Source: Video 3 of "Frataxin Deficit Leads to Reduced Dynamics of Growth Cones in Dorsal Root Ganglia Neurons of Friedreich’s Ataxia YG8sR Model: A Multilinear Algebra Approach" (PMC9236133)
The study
The authors culture dorsal root ganglion (sensory) neurons from adult mice of a Friedreich's ataxia model (YG8sR, low frataxin) and from control mice (Y47R, carrying a human frataxin transgene with a normal-length GAA repeat on a background lacking mouse frataxin). They film living growth cones, the motile tips of growing neurites, and measure their shape and movement by manual tracking and computational methods.

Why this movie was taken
It is one of three control examples, from the third Y47R mouse, 2 months old; three YG8sR movies are the counterparts. Dissociated neurons were grown 12–14 h on poly-ornithine and laminin with NGF and GDNF, with no injury. Single panel, phase contrast, 40× dry objective, no fluorescent marker; grey levels are optical contrast only. The methods give one frame every 30 s for 1 h, which fits the 121 frames. No clock or scale bar is printed. Movies were rotated to a common orientation for analysis; whether this file was rotated is not stated.

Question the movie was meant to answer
How does a control growth cone change shape, advance and turn over an hour?

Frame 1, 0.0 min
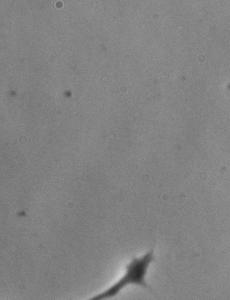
A sensory neuron from a control adult mouse is extending a neurite across laminin, and the growth cone at its tip decides where the neurite goes. In growth cones generally, the thick central domain holds microtubules, mitochondria and vesicles. The thin periphery is built from actin, bundled in filopodia and meshed in lamellipodia. Actin polymerises at the leading edge while myosin pulls the network rearward. When integrins grip laminin, that flow is coupled to the substrate, so the edge advances and microtubules follow, consolidating new shaft. NGF and GDNF support this growth, which costs ATP, and this is one reason to ask whether low frataxin would disturb it: frataxin is a mitochondrial protein that helps to assemble iron-sulphur clusters [PMC3027643]. This control supplies the normal pattern of advance, turning and reshaping.

At the start, the growth cone is compact rather than spread: a dense, phase-dark body, probably thick and organelle-rich, sits on a tapering shaft, with no broad lamella resolved. It is already polarised, with one stout process tapering forward into a faint thread, probably a filopodium, and a shorter spike on its flank. The laminin ahead is free of other neurites, so any turn is unlikely to be contact-driven. A single frame cannot tell whether the cone is advancing, pausing or retracting.

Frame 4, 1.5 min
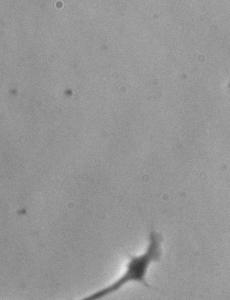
The growth cone is protruding from its front, not moving as a whole: the stout leading process lengthens first as a narrow finger, then spreads sideways into a thin, paler sheet with a filopodium-like thread at its tip. The dense body stays almost in place, so this is advance of the periphery without the central domain following yet. The narrow-then-broad order within 90 s fits actin assembling along a leading axis and then branching, probably through Arp2/3, into a lamellipodium, although cytoplasm flowing into the process may add to it.

The sheet widens mainly on the flank facing away from the shaft's concave side, while the process bends off the shaft's axis. That asymmetry could begin a turn, but only if microtubules and organelles enter it. The flank spike persists, and a small new one shows on the opposite shoulder. Behind, a swelling in the shaft smooths out as the shaft narrows, perhaps as its contents redistribute or tension rises.

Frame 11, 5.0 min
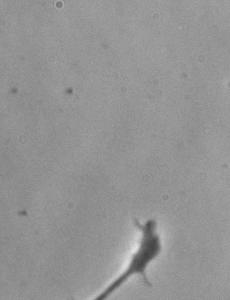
The growth cone is now engorging the process it sent out: over about 2 min, dense cytoplasm fills the pale leading process until body and process form one elongated, dark mass. The tip gains little ground after its early thrust, so the rear is catching up with the front. Organelles and microtubules probably enter along the new axis, perhaps helped by myosin-driven contraction, though phase contrast cannot separate transport from thickening. This meets part of the condition set earlier for a turn.

The sheet was short-lived, collapsing into a narrow finger within 30 s before filling began, so protrusion did not need a stable lamellipodium. From 3 min, thin filopodium-like processes appear near the tip on the concave side, reaching, curving and shortening between frames, as expected of exploratory actin bundles that have not gripped firmly. By contrast, the rear flank spike keeps its tip in place while the body moves ahead, suggesting adhesion. The shaft straightens and swings toward the cone's new axis, consistent with tension from forward pulling.

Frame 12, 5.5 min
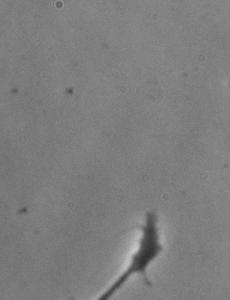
The growth cone has resumed protrusion along its new axis: in 30 s the leading process lengthens by roughly its own width, while the rear of the dense body hardly moves. The new end is paler and blunt, so it is probably thin, actin-rich periphery extending ahead of the filled region. Behind it, the notch between process and body has smoothed into a taper, consistent with cytoplasm continuing to move forward. The whole field is dimmer, so overall darkening is not evidence of filling.

The side process on the concave flank, which pointed forward 30 s ago, now trails rearward as a long, faint thread from a stub-like base. Its base stays roughly in place as the tip passes it. The process has therefore swung back rather than shortened, as expected if it lost its forward grip and was bent by rearward actin flow. A small point now sharpens the opposite flank, possibly a nascent protrusion. The rear spike's tip still holds its position, which supports adhesion there.

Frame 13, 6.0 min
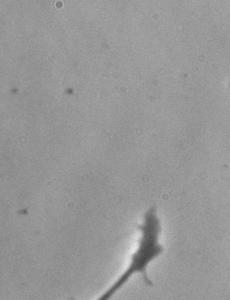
The growth cone is now widening the process it just extended: in 30 s the narrow, blunt finger becomes a broader lobe ending in a soft point, while the tip gains only about half the process's earlier width. The broadening is greatest on the flank away from the concave side, as in the first sheet. This repeats the narrow-then-broad order seen by 1.5 min, so the cone probably alternates between extending and spreading. Branched actin growth at the sides could drive it, but this lobe is denser than the first sheet, so cytoplasm flowing forward probably contributes.

The small point on the flank away from the concave side holds its position and becomes a blunt knob, mostly because the outline just ahead of it indents. It may therefore be an anchored corner rather than a growing branch. The concave-side stub stays put, and its thread is fainter but still trails rearward from it in the same place, so the filopodium persists although it is not steering the tip. The rear body, shaft and spike tip barely move, so this is still reshaping of the front rather than movement of the whole cone.

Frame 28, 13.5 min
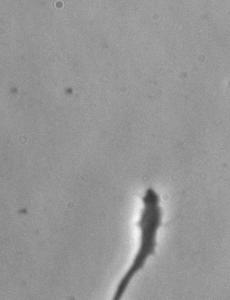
The growth cone is now moving as a whole, letting go at the rear while turning its old body into shaft. After a brief hesitation, the tip makes most of its gain between about 7 and 10 min, ending in a narrow dense knob. The knob then draws back slightly and the front refills into a broad, dense end that gains little more ground. That end is probably thickened by cytoplasm or contraction.

The rear spike shortens from about 7 min and is nearly gone by 10 min, so its adhesion was temporary. As it goes, the shaft swings toward the cone's axis, probably because forward tension meets less resistance. The corner on the outer flank also flattens, and the rear body narrows into a curved neck, as expected if microtubules are bundling there and fixing the turn.

The concave-flank filopodium is long and clear at 7–8.5 min, with its end hooking at 8 min as if it has little grip. It then fades by about 9.5 min without redirecting the cone.

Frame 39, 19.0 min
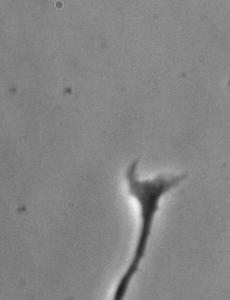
The growth cone has changed mode, from a compact, thickened tip to a spread front with two competing branches, while its old body becomes shaft. Pale, thin periphery first reappears at the tip by 14.5 min, then forms short prongs by 16 min and a broad sheet across the front by 18 min. By 19 min the cone has a curved horn on the inner side of the bend and a longer, tapering process on the outer side. Here narrow processes follow a sheet, so narrow-then-broad is not a fixed order. Local actin bundling, or collapse of the sheet between gripped points, could explain this.

Behind the front, the body narrows progressively and dense material is confined to a forward wedge, probably through microtubule bundling and forward transport. The bend also straightens, consistent with forward tension, so the earlier curved neck had not fixed the turn. The wedge feeds both branches, leaving the next direction undecided.

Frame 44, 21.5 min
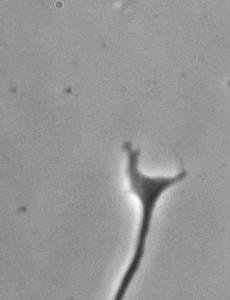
The growth cone's two branches now play different roles: the inner one advances while the outer one holds its ground. The inner horn first loses its fine curved tip to a blunt, dark knob at 19.5 min. From 20.5 min it straightens and lengthens forward, ending in a small knob with a side nub. The curl was therefore probably flexible periphery that folded or retracted before actin assembly resumed.

The outer branch's tip barely moves while its pale sheet thins into a narrower arm, so the tip is probably gripping laminin. From 20 min a thin filopodium projects forward from it and sways, still exploring. Between the branches, the ragged edge smooths into a concave arc, as expected of a contractile margin pulled taut between adhesions; this favours sheet collapse between gripped points.

The dense wedge still feeds both arms while the neck behind it slims, continuing the conversion to shaft. The inner branch leads in extension, but no turn is committed yet.

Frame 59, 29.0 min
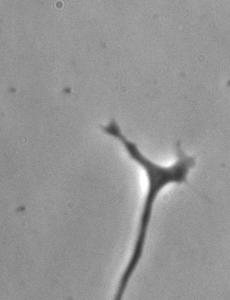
The growth cone is splitting into two smaller cones, so its branches' division of roles was temporary. The inner arm lengthens and swings away from its sibling. A long filopodium projects outward from its end at 25–26.5 min, and the arm's pale tip then advances in that direction, so the filopodium probably guided the swing. By 27.5 min the tip is a dense knob and, by 29 min, a small spiky triangle. The arm behind slims around a swelling, probably packed with organelles, as it begins to look like shaft.

The outer arm barely gains ground at first. Its end thickens into a dark knob by about 25.5 min, spreads into a fan by 27.5–28 min, and bears pale veil and filopodia by 29 min. Here filling precedes spreading, so delivery of microtubules and membrane may have revived actin assembly.

From 22.5 to 24 min the outer arm's filopodium reaches the inner arm, which sends out a short stub to meet it. By 24.5 min the thread is free and crumpled, and it fades by 26.5 min, so any contact was too weak to draw the arms together. The junction shifts forward and toward the outer arm, as expected if both tips grip and pull. Dense material enters both arms, so neither direction has won.

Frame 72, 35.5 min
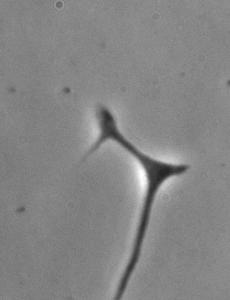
The growth cone's two arms are diverging again: the inner one consolidates while the outer one loses its spread front, so the outer arm's revival was temporary. Its veil shrinks by 31 min, and a narrow process then grows from its forward corner, carrying a fine thread well beyond the old edge by 34.5 min. Meanwhile its broad end tapers, and within the next minute the extension is drawn back to a short, dark point. Weakened adhesion with continuing actomyosin contraction could explain this abrupt loss.

The inner arm's swelling disappears by 30 min as its tip enlarges, consistent with cargo arriving there. The arm then becomes an even, slender shaft, probably with bundled microtubules. Its small cone gains ground slowly and veers forward. A flank spur, present by 32–33.5 min, lengthens sharply by 35.5 min, pointing outward and rearward; its tip reaches new ground, so it is a protrusion, not a retraction fibre.

Dense material still sits at the junction, so the outer arm has weakened but is not eliminated.

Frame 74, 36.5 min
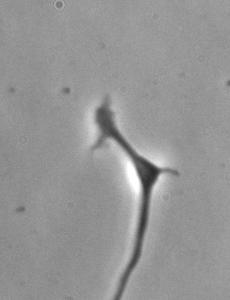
The growth cone is now withdrawing its outer branch, tipping the contest toward the inner one. The outer arm shortens to a blunt stump in the first 30 s. Its tip then stays nearly in place while its dense body draws back into the junction, leaving only a thin thread. The thread is probably a retraction fibre still gripping laminin, with microtubules and organelles likely pulled out of the arm by actomyosin contraction.

The junction shifts toward the inner branch and the shaft swings into closer line with it. This reverses the earlier shift and supports a balance of pull between the two tips, with the outer pull weakening.

The inner cone stays anchored and broadens, and a pale prong projects forward from it by 36.5 min, suggesting renewed actin assembly. Its flank spur shortens to about half and thickens, with a faint bent thread at its end, so its reach was exploratory. Dense material remains at the junction and has yet to move into the inner arm.

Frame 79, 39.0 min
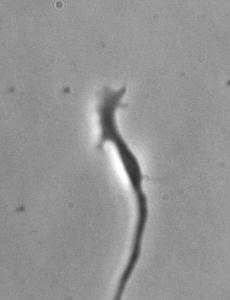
The growth cone has settled the contest for the inner branch, turning the former fork into a swelling along one continuous neurite. The junction loses its corner and slides sideways into line with the inner arm. The arm thickens as the junction slims into a spindle, so dense cytoplasm, probably carrying organelles and microtubules, is now entering it. Tension toward the inner tip and release of the outer pull could both straighten this path.

The outer arm is reduced to faint threads. A dark bead on it at 37 min, probably trapped cytoplasm, is gone by 37.5 min. The remaining thread is straight at 38.5 min and kinked near its base by 39 min, as expected if a retraction fibre loses tension.

The inner cone sends prongs to both sides by 37 min. The longer one, on the outer-branch side, shortens by 38 min, then a pale sheet spreads there and ends in a point at 39 min. The flank spur shrinks to a stub. Growth is therefore redirected forward, probably by renewed actin assembly, though net advance is still small.

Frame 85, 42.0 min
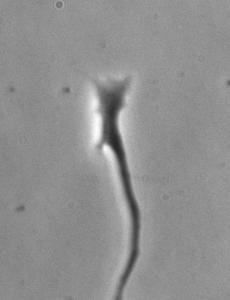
The growth cone is moving the contents of its former fork into the surviving tip and rebuilding a single, broad front. The spindle-shaped swelling slides forward and flattens, leaving an even, slender shaft by about 41.5 min while the cone ahead widens. This supports forward delivery of cytoplasm, probably with organelles, followed by microtubule bundling behind, although stretching could also slim the shaft. The shaft swings sideways into line with the cone, as expected under forward tension. The outer branch's last thread thins to a faint line as the shaft moves away. A small nub marks its place on the shaft at 41 min, so the retraction fibre is probably being drawn out rather than released.

At the tip, a rounded sheet on the outer-branch side shows brief dark edges at 39.5 and 40.5 min, probably ruffles where actin-driven membrane lifts. Protrusion then spreads to both sides, and by 42 min a pale fan spans two pointed corners, with a fine filopodium at the inner one. Net advance is modest. The rear spur stays in place, so the cone is probably still anchored there.

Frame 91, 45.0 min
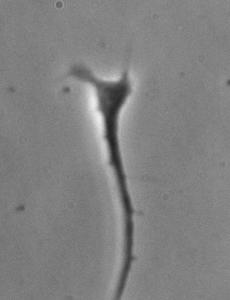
The growth cone is exploring again from its two front corners while its rear becomes shaft, so the single broad front was brief. The outer-branch-side corner acts first: a dark prong juts sideways by 43 min, then collapses by 43.5 min and leaves a thin, forward-pointing filopodium. The inner corner's filopodium lengthens, and from 44 min a pale sheet spreads along it, becoming a rounded, denser paddle by 45 min. Actin assembly was probably guided by that filopodium, with cytoplasm following. Between the corners the margin draws into a concave arc, so the centre gains no ground.

The rear spur gives up its anchorage: it bends rearward, merges along the shaft by about 44 min and leaves a small point. The body there slims into a neck as dense contents concentrate in the forward wedge. The shaft straightens sideways and draws out threads on its outer-branch side. The foremost is the faint remnant of the lost branch, still joined to a small nub on the shaft, and two shorter ones lie behind it. These are probably retraction fibres at former adhesions, supporting tension along the neurite.

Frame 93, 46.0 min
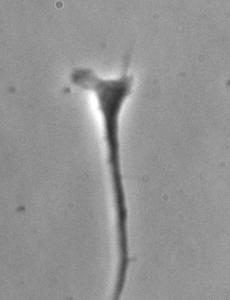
The neurite is straightening as its shaft breaks free of an old anchorage, which strengthens the earlier reading of the side threads as retraction fibres. At 45.5 min the shaft bends most sharply where the middle thread meets it, as if held there against tension. By 46 min that thread is gone, the kink has opened and the shaft has jumped toward the inner side by most of its own width, after creeping by much less in each preceding 30 s. Only a slight dark thickening marks the spot. The thread farther back lengthens as the shaft moves away while its tip stays in place, so it is probably being drawn out from a remaining laminin adhesion. The outer branch's faint remnant still lies ahead.

At the front, the inner paddle gains no ground: it sends a faint point rearward at 45.5 min, then becomes a rounded lobe with a dark rim and paler centre, probably ruffled or folded membrane. The outer-branch-side corner keeps its filopodium, now thicker at the base, and a small pale veil appears beside it, suggesting local actin assembly. The dense wedge hardly advances, so the shaft's sideways shift reflects release of tension more than forward growth.

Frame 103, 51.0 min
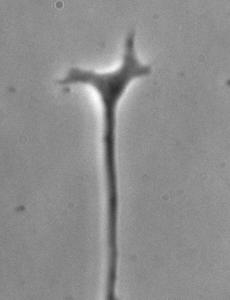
The growth cone is building a new branch front at its outer-branch-side corner, again using filopodia as guides. A thin filopodium projects sideways there by 47.5 min, and a pale sheet fills the angle between it and the older forward filopodium by 48.5 min. The sheet darkens by 49.5 min, then its margin hollows by 51 min, leaving a dense forward prong and a short lateral one. The forward prong thickens along the old filopodium's path with little gain in reach, so cytoplasm is probably filling an existing actin track, with contraction drawing in the web between.

The inner paddle flattens into a denser arm and sends a fine filopodium outward from 49.5 min, but its tip gains little ground. The wedge feeds both sides, so the next direction is open.

Behind, the neck narrows farther forward as the shaft lengthens. The shaft swings inward by about its own width from 46.5 to 49.5 min and is then nearly straight. It draws out the rear thread, whose tip stays as a bead at one place on the laminin. The middle of the thread becomes almost too faint to follow by 51 min, but the bead is still there, so the shaft has straightened without clear release of this last tether.

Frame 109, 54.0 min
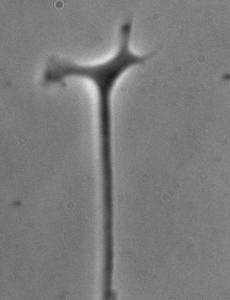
The growth cone is extending on both sides, and the inner arm is ahead mainly because a small new cone is forming there, so the contest is still open. A pale sheet flickers at the inner tip, widens into a fan by 52.5 min and becomes a blunt lobe by 53 min, passing the old filopodium's reach. Its edge turns dark and spiky by 53.5 min, then a pale veil lies beside a dense rear corner. Actin-driven spreading followed by ruffling or local contraction would explain this sequence. The stalk behind stays slim and dense, consistent with cytoplasm supplying the tip.

The forward prong surges by nearly two shaft widths to a faint, bent tip at 52 min. It then gives back about half as the tip condenses into a dark knob by 53.5 min, probably by folding or partial retraction. Its net gain is about one shaft width, not much less than the inner tip's. The blunt lateral prong thins into a forward-slanting filopodium. The wedge edges forward as the neck lengthens, but the shaft's apparent sideways shift is shared field drift, so new tension release is not shown.

Far back, a small dark process comes into view beside the shaft and closes against it by 54 min; it may be a branch or another neurite.

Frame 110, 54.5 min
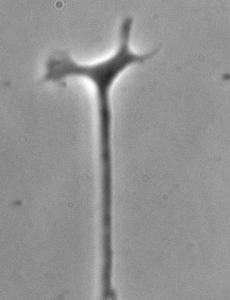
The growth cone is rebuilding the small cone on its inner arm without yet moving its centre. In 30 s the dense rear corner there disperses, while the pale veil on its forward side becomes a rounded, more evenly dense lobe. Material has probably spread from a ruffled or contracted edge into a flatter sheet, with actin assembly renewed along the forward margin. A faint thread is left projecting outward from the rear corner, but the lobe gains almost no ground.

The forward prong's dark knob also opens out, thickening the faint tip ahead of it with little gain in reach. This favours reversible folding over lasting retraction in the previous note. The lateral filopodium lengthens slightly and curves forward, still exploring.

The wedge holds its place while the neck just behind it pinches in, ahead of a slight swelling in the shaft. That swelling may be cargo in transit, though the field is brighter and focus may differ. Both sides remain supplied, so the direction is still open.

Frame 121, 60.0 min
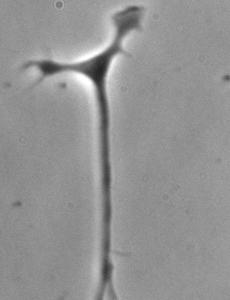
The growth cone ends the hour divided between two active fronts, so the inner arm's earlier lead was temporary. The forward prong on the outer-branch side flares at its tip by 55.5 min and is spiky by 56.5 min. It then spreads into a broad sheet by 59–60 min, gaining ground late. A dark rim on its leading edge suggests a ruffle, where actin-driven membrane lifts. Meanwhile the lateral filopodium briefly thickens, then shortens to a thin spike, probably losing its grip.

The inner cone does the reverse: its veil hollows between two diverging processes, which lengthen while its body condenses in place. Contraction between adhered filopodia would explain this. The wedge and front of the shaft swing toward the inner arm, probably because that arm is still pulling while the lateral tether weakens.

Far back, the process beside the shaft has joined it, making a fork whose dark swelling climbs forward by nearly two shaft widths from 57 to 60 min. The shaft itself is not sliding forward: the rear side thread is clear again, with its base and tip where they were, so the fork is moving along the shaft. A second neurite whose growth cone has met this shaft and is crawling along it is the likeliest reading. Unzippering of two shafts under tension, as seen in olfactory axons [PMC5478281], or a travelling branch point remains possible.

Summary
The growth cone advances by cycling between actin-driven protrusion, filling with dense cytoplasm, and conversion of its rear into shaft. Actin, microtubules and adhesions are inferred, because nothing is labelled. From 0 to 13.5 min it extends and fills a leading process, frees its rear spike and bends off the shaft's original axis. It spreads at 14.5–18 min and has two arms by 19 min, which become two small cones by 29 min. The outer arm revives, then fails at 35–36.5 min, leaving a probable retraction fibre that is drawn out, not released, as the shaft moves away. By 39–42 min the junction's contents have moved into the inner arm, which rebuilds a broad front. From 43 min both corners explore again. The shaft straightens gradually from about 39 to 50 min, with one abrupt step at 46 min as a side tether frees it. Both sides extend at 52–54 min, and the outer-side prong spreads late. At 60 min two active fronts share one dense wedge.

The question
This control cone advances in bursts and steers by branching and selection. Its front ends the hour roughly seven to eight times the cone's starting length ahead, with pauses and local retractions. Its shape changes from compact to elongated, forked, single-fronted and forked again (0, 13.5, 35.5, 42, 60 min). It bends early, and its course later shifts when the outer arm loses (35.5–39 min). The answer is clear for shape and advance, but partial for turning: shaft straightening realigns the neurite, and the last fork is unresolved. The second control movie (Video 2) also shows a cone that forks, drops one arm and sends the junction's contents into the survivor, whereas the first (Video 1) advances mostly as a single cone, so forking is one control pattern among others. One cone without a scale cannot give absolute speed, and this movie alone shows nothing about frataxin.

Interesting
1. Contents may follow the outcome of the contest. Dense material waits at the junction while the outer arm fails, then enters the inner arm (35.5–42 min). Adhesion loss may therefore decide before microtubules commit. The order is fairly clear, the mechanism uncertain. Test: film EB3, actin and paxillin together, then detach one arm locally.

2. The shaft loses its record of turns. It is bent at 13.5 and 35.5 min but nearly straight by 50 min, probably under tension between few adhesions; in rat sensory neurons, net growth-cone traction is balanced by axon tension [PMC4624864]. The jump at 46 min, when one thread goes, supports this. The rear thread behaves differently: its tip stays in one place on the laminin from 46 to 60 min while the shaft moves away, so some tethers stretch rather than break. Test: laser-cut threads or shaft, with traction force microscopy and membrane label.

3. A second neurite may be joining the shaft from behind. A process comes into view beside the shaft from about 51 min and joins it by about 55 min, and its swelling then climbs forward while the shaft stays put. In Video 2 a second neurite visibly meets a shaft and makes a similar Y. Confidence is moderate, because its origin is out of view; a travelling branch point or unzippering shafts remain possible. Test: label single neurons and image tubulin over a wider field.

